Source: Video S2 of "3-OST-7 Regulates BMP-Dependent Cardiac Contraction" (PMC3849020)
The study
The authors use antisense morpholinos injected into early zebrafish embryos to reduce 3-OST-7, an enzyme that adds a rare sulfate modification to the sugar chains of heparan sulfate proteoglycans, and test what it does in the developing heart.

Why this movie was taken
It is part of the first description of the knockdown embryos. It shows the heart of one living 3-OST-7 morpholino-injected Tg(cmlc2:gfp) embryo at 48 hours post fertilization, in lateral view; a companion movie shows an uninjected control of the same line. The cmlc2 promoter drives GFP in heart muscle cells, so the grey signal (brighter = more GFP fluorescence) marks the myocardium. Single panel: the ventricle is on the left and the atrium on the right. Which of the two 3-OST-7 morpholinos was used is not stated for this movie. Frame interval, playback speed and scale are not given, and no clock or scale bar is printed.

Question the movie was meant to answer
How does each chamber, ventricle and atrium, move over time in an embryo with reduced 3-OST-7?

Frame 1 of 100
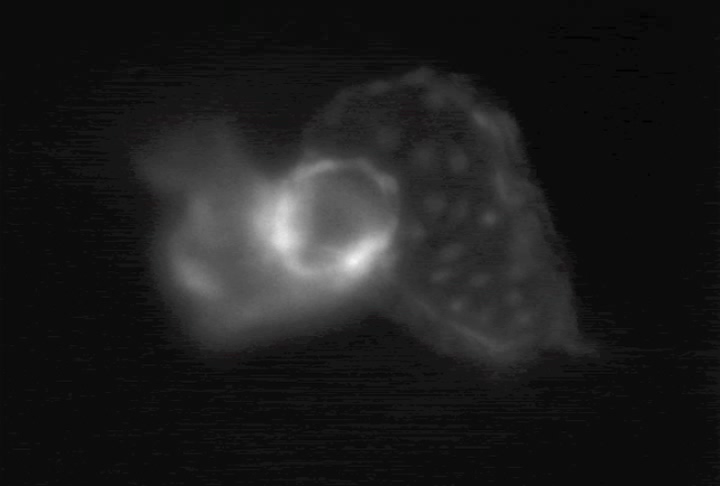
This is a two-chambered embryonic heart at 48 hours, its muscle lit by GFP under the cmlc2 promoter. In a normal zebrafish heart at this age, pacemaker cells at the venous inlet fire first. Excitation then spreads cell to cell across the atrium, slows at the atrioventricular canal and sweeps the ventricle toward the outflow tract. In each cell, the calcium released must engage assembled sarcomeres before a wall can shorten and push blood. Reducing 3-OST-7 removes a rare sulfate from heparan sulfate chains, which can change how cells bind extracellular ligands; the movie asks whether each chamber still moves.

The atrium is broad and thin-walled, and its scattered brighter spots probably mark the thick, nucleus-containing centres of single cardiomyocytes. It looks expanded, as if filled, though one frame cannot fix its phase. The ventricle is brighter, which need not mean more muscle per area: at 48 hours cmlc2 is itself expressed strongly in the ventricle and weakly in the atrium (PMC2773122), and thicker or overlapping muscle could add to this. The bright ring where the chambers meet is a muscular wall around a lumen seen nearly end-on, probably the canal region or a bend of the ventricle. GFP in both chambers shows that cardiac muscle differentiated here, but reports neither sarcomere assembly nor contraction.

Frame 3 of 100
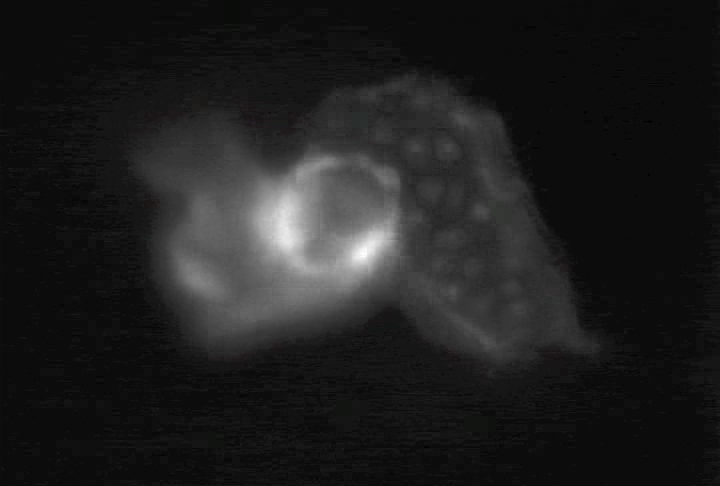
The atrium is starting to contract, so this embryo's pacemaker, conduction across the atrium and atrial sarcomeres all work well enough to shorten the wall. Its outer wall holds nearly still at first, then draws inward toward the ventricle, and the atrial cardiomyocytes shift with it. Several of the cells go from elongated to rounder spots, some with a bright centre and fainter rim. That would fit cells shortening and thickening as the stretched wall gathers, although a change in focus could contribute. The tapered inlet end barely moves, probably because it is anchored to the venous pole.

The ventricle's outer wall does not visibly change. The lower bright segment of the ring shifts slightly toward the atrium, which could be passive pull by the contracting atrium. Ventricular stillness is not yet a defect: in normal hearts the ventricle also waits while conduction slows at the canal. The test is whether it shortens after this atrial beat.

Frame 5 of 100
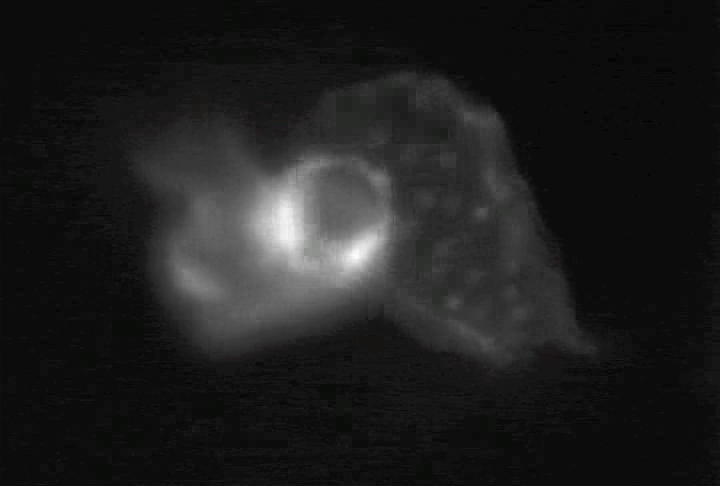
The atrium reaches the peak of a shallow contraction between these frames and has begun to relax by the end. Its roof recovers about half of its travel, but the outer wall has only started back and still lies well inside its filled outline, while the inlet end stays fixed. This relaxation probably follows calcium being cleared from the atrial cardiomyocytes, which lets the wall stretch again as venous blood refills the chamber. Many cell spots fade as the wall lets go, which would fit flattening cells, but a focus shift or video compression could hide them too.

As the atrium relaxes, the atrial-side wall of the ring snaps back toward the ventricle and the ring narrows by roughly a tenth. Muscle around the canal may be contracting after the atrium, as conduction order predicts; alternatively, the relaxing atrium is simply releasing or pushing this wall.

The ventricle's outer wall and its bright patch rock only slightly and do not draw inward, so its main body shows no visible shortening yet, even as the atrium relaxes. One beat is still too little to call this a ventricular defect.

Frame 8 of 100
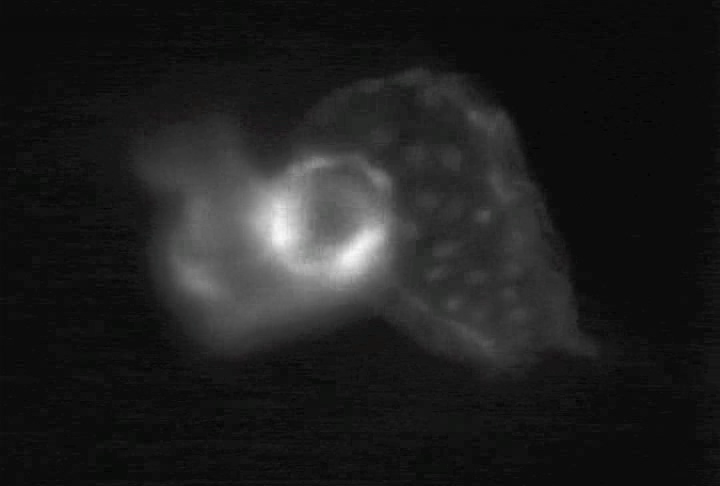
The atrium is in diastole and refilling: its outer wall bulges steadily away from the ventricle and its roof rises slightly, while the inlet end stays anchored. Venous return is probably stretching relaxed muscle. The atrial cell spots become clearer as the chamber expands, which weakens my earlier idea that they faded because cells flattened; compression or focus is more likely.

The ring keeps nearly the same outer diameter. Its ventricle-side band shifts slightly toward the ventricle early and then holds, while the lower band becomes longer and broader and its inner edge blurs. This could be local muscle thickening, but a tilt or focus change as the filling atrium moves the canal fits as well, and the lumen does not close.

The main ventricle again shows no inward wall movement, even with the atrium well into refilling. A normal ventricle would be expected to follow atrial contraction, so suspicion of weak or absent ventricular shortening grows, though further beats must test it. GFP cannot separate failed excitation from failed contraction.

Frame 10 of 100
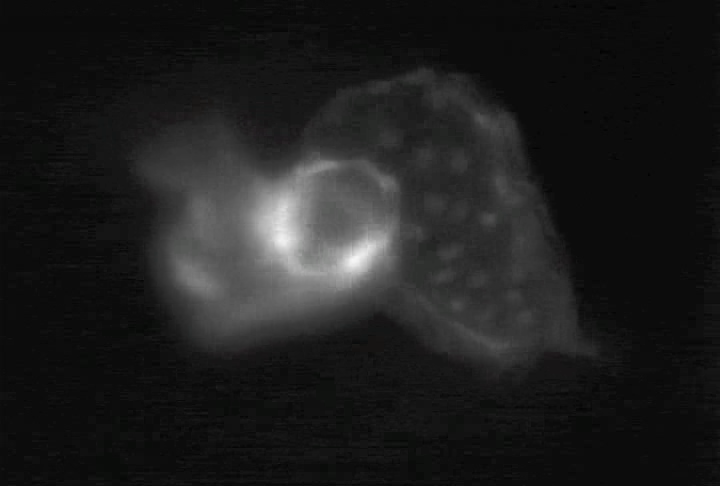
The atrium reaches its fullest at the end of diastole and has not yet begun its next contraction. Its outer wall, which bulged steadily during early refilling, slows and settles at its outermost position. The ring and the canal-side atrial cardiomyocytes meanwhile drift together toward the venous side, and cells nearer the anchored inlet move less. With the atrial wall at rest, this drift is probably recoil of the canal or late redistribution of blood, not a new atrial beat.

The ring's atrial-side wall moves outward more than its ventricle-side band, so the ring widens again by several per cent, and the lower band becomes narrower and crisper. The broadening and the narrowing noted earlier were therefore reversible. Canal muscle relaxing after a weak squeeze would give this, and so would passive stretch or tilt as the filled atrium settles.

The main ventricle's outer wall still shows no inward stroke. The ventricle has now passed a whole refilling of the atrium, well beyond any normal delay at the canal, without a visible beat of its own.

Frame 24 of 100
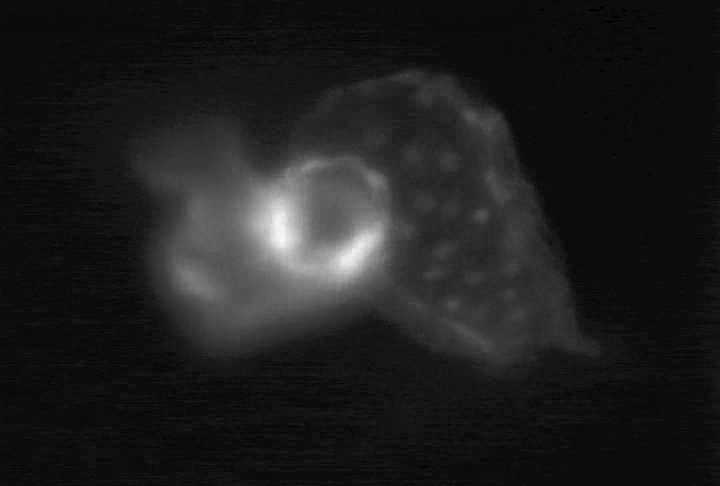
The atrium completes two more beats, at about frames 12 and 21, and is partly refilled again, so its pacing and contraction repeat regularly. In each beat the roof and outer wall draw in within about two frames; the roof then springs most of the way back at once, while the outer wall takes several more frames to bulge out, and the venous inlet stays anchored. At peak contraction the cardiomyocyte spots become rounder, clearer and closer together, then fade as the wall re-expands. Their return with each beat supports the idea that the cells shorten and thicken, though focus may add to it.

The ring drifts slowly toward the atrium through late filling, reaches furthest at the peak of atrial contraction, and snaps back toward the ventricle within about two frames. As it snaps back it narrows by roughly a tenth, then widens slowly during refilling. The drift fits passive pull by the atrium, but narrowing just after the atrial beat is also what a weak canal or ventricular-base contraction would give.

The main ventricle's outer wall and bright patch only rock slightly with each atrial beat, with no inward stroke. With conduction delay now an unlikely explanation, this supports absent or very weak ventricular shortening, from failed excitation or failed contractile machinery.

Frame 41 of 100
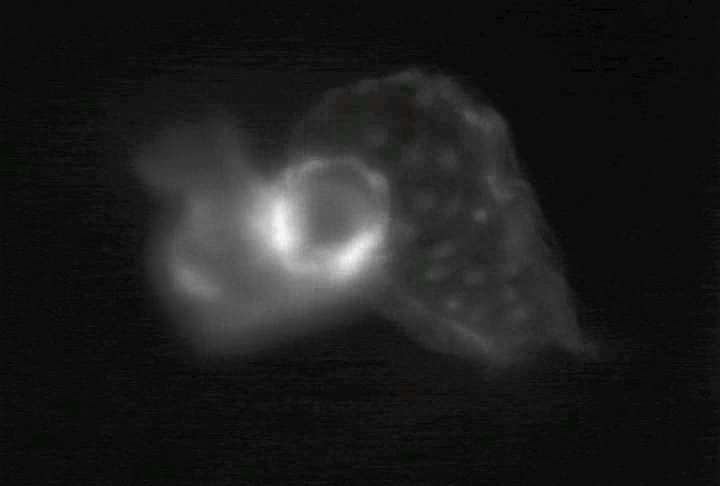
The heart has settled into a steady pattern in which the atrium keeps beating while the main ventricle does not. Two more atrial beats pass, at about frames 30 and 38, and between them the atrium refills to almost the same outline and cell layout as before, so its muscle shows no sign of tiring or progressive stretching. In the latest beat its roof flattens and its outer wall draws in briefly and shallowly, taking in roughly a tenth of the atrium's visible area, and its cardiomyocyte spots sharpen and round up before the wall begins to spring back.

The ring drifts slowly toward the atrium before each beat, and its ventricle-side band is broadest as the atrium contracts. As the atrium lets go, the band thins and the ring snaps back and narrows by roughly a tenth, with the lumen open throughout. A canal contracting weakly after the atrium should narrow at just this moment, so that explanation stays alive beside passive pull or tilt.

The ventricle's outer wall still shows no beat. Intermittent conduction block would allow an occasional ventricular beat, and none appears in the cycles examined. Zebrafish embryos this age can survive on diffused oxygen (PMC7916704), so a failing ventricle need not stop the atrium.

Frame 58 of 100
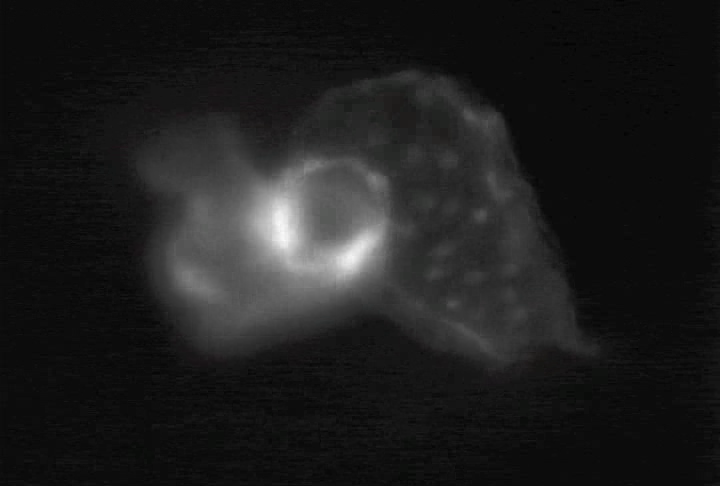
The atrium keeps the same regular rhythm and the main ventricle still shows no beat, so the difference between the chambers is stable. Two more cycles pass, with contractions at about frames 47 and 56. In each the atrium fills slowly, then its roof flattens and its cardiomyocyte spots round up and crowd together within a frame or two. By the end the roof has largely sprung back while the outer wall is still refilling; each time the chamber fills, outline and cell layout return to the same place. The cells shorten nearly together, arguing against fibrillation and for intact electrical coupling across the atrium.

The ring's ventricle-side band again broadens only around the atrial contraction and recovers afterward, as expected of muscle being pulled or tilted. The ventricle's outer wall and bright patch rock a little but show no inward stroke.

In other zebrafish mutants, losing ventricular myosin silences the ventricle while the atrium beats, whereas losing the cardiac L-type calcium channel also leaves the atrium fibrillating. This coordinated atrium resembles the first pattern, so a ventricular contractile defect is plausible, but failed conduction into the ventricle is not excluded.

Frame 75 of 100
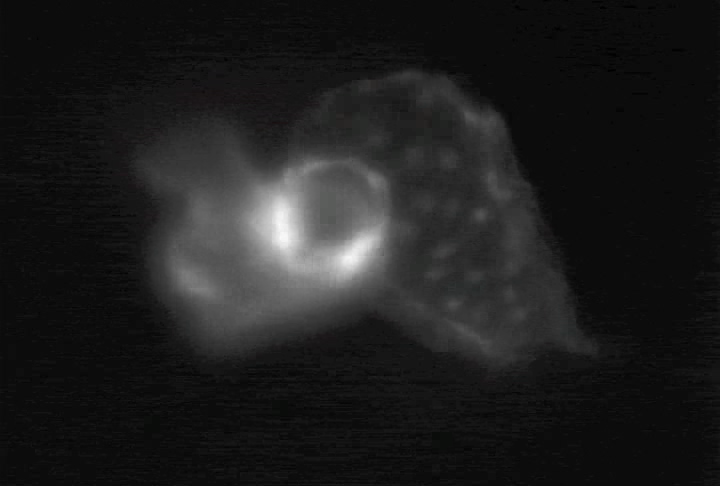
The heart keeps its split behaviour: the atrium delivers two more ordinary beats, at about frames 64 and 73, and the main ventricle shows none. The atrial roof and outer wall draw in quickly and the cardiomyocyte spots in the upper wall sharpen and crowd together. By the end the roof has recovered and the outer wall is partway back, matching its place at the same point of earlier cycles. The atrial muscle therefore shows no progressive dilation or weakening, even though it works against a ventricle that gives no visible stroke.

The ring again drifts slowly toward the atrium before each beat, then snaps back and narrows slightly without its lumen closing. This repeatable movement gives no evidence of a strong squeeze by canal muscle, though a weak one would fit. The ventricle's outer wall and bright patch only rock with the atrial beat.

A change in an extracellular sugar could plausibly act here through growth-factor signalling: heparan sulfate binds BMPs such as BMP2 and BMP4 with high affinity (PMC9893541), and altered signalling might disturb sarcomere assembly in ventricular cells. That is a guess. Testing it would need sarcomere staining, while calcium imaging would show whether excitation reaches the ventricle.

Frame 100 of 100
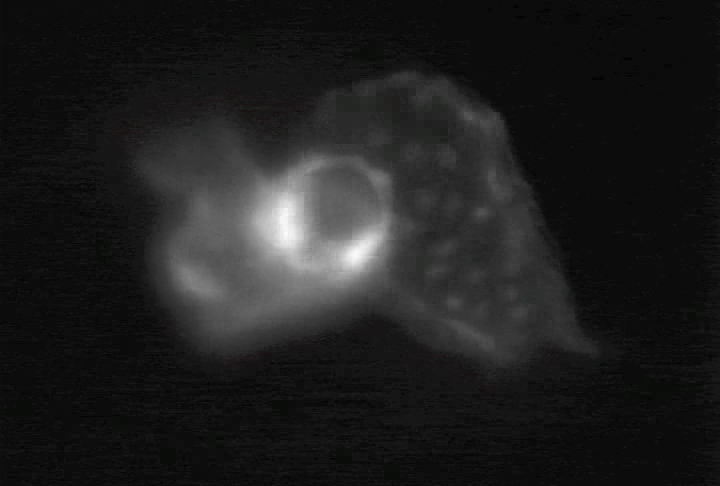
The atrium ends the movie as it began, still beating rhythmically beside a ventricle that shows no clear stroke of its own. Three more beats pass, at about frames 82, 90 and 99. In the last, its roof flattens and its outer wall draws in over two or three frames, with the cardiomyocyte spots rounding up. One frame later the roof is already more than halfway back, but the outer wall has recovered only about a quarter, so the atrium is just starting to refill.

The roof's quick recoil, with the ring lumen open, leaves room for some ejected blood to fall back through the canal. This is a guess, since blood is unlabelled, and it would not be a defect in itself: normal hearts at this age, before valves form, already show strong reverse flow at the canal (PMC2773122). The ventricle does not visibly swell to take up the stroke.

The ring again shifts toward the atrium, its ventricle-side band broadens with the beat, and it narrows slightly afterward while the lumen stays open. Passive pull remains likely, but weak contraction of the canal or of a ventricular bend cannot be excluded.

In this embryo, then, reduced 3-OST-7 accompanies a ventricular failure, with an atrium that beats steadily but shallowly. Linking it to the enzyme needs the control and rescue; motion alone cannot separate failed excitation from faulty sarcomeres.

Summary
In a zebrafish heart, the pacemaker at the venous inlet excites the atrium, and the atrioventricular canal delays the signal before the ventricle contracts. In this 48-hour embryo with reduced 3-OST-7, the atrium repeats its part of the sequence but the main ventricle shows no beat of its own. Atrial muscle starts to shorten by frame 3 and peaks at frame 4, drawing in the roof and outer wall. The roof then recoils within about two frames, and the outer wall refills over about six. There are 12 atrial beats in 100 frames, peaking every 8 or 9 frames, with none dropped. Real heart rate is unknown because the frame interval is not given. The ring drifts toward the atrium until the atrial beat, then snaps back and narrows by roughly a tenth, its lumen staying open. The ventricle's outline changes by only about 4 to 8%, as a slight rocking without an inward stroke, although its muscle expresses GFP. Atrial pacing, conduction and sarcomeres therefore work, though the beat is shallow; the ventricle fails at excitation, contraction or both.

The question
The atrium contracts and refills rhythmically, while the main ventricle shows no visible contraction. Atrial beats peak at about frames 4, 12, 21, 30, 38, 47, 56, 64, 73, 82, 90 and 99, and no ventricular stroke follows any of them. In the companion control, the ventricle's projected outline shrinks by about 60% and the atrium's by about 43% in each beat, with the ring sweeping far toward the ventricle. Here the atrial outline shrinks by only about 8 to 10%, so the atrium is weaker than in that control too. The movie answers clearly that the chambers differ, but only partly how complete the ventricular failure is: the ventricle is blurred, and weak contraction at the ring remains possible. One embryo and one control cannot prove that losing 3-OST-7 is the cause. This movie cannot identify the mechanism, but in a companion calcium movie of another morphant, calcium rises in the atrium and then spreads through the ventricle in each cycle. Complete conduction block is therefore not the general rule in these embryos, which favours failed contraction.

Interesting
1. The ring drifts toward the atrium before each of the 12 beats, then snaps back and narrows by roughly a tenth. The atrium pulling and releasing the canal may explain it, but the narrowing comes after the atrial beat, as weak canal or ventricular contraction would. Confidence in a purely passive motion is low to moderate. Stopping the atrium optogenetically, or high-speed light-sheet imaging, would test it.

2. In an explanted morphant heart loaded with a calcium dye, the atrium fires 12 times while the ventricle fires 9 times, each at its own pace. Excitable ventricular muscle is therefore present, but coupling across the canal may be fragile, or explanting may have damaged it. Confidence is low, because it is one heart out of the body. Voltage and calcium mapping in intact morphants would separate these.

3. The atrium looks broad beside a compact ventricle, yet its filled outline stays almost the same from cycle to cycle. It may have enlarged earlier under poor outflow and then stabilised at a shallow stroke, or orientation may exaggerate it. Confidence is low. Three-dimensional volumes and cell counts, with controls from before the first heartbeat to 72 hours, would separate dilation from altered growth.

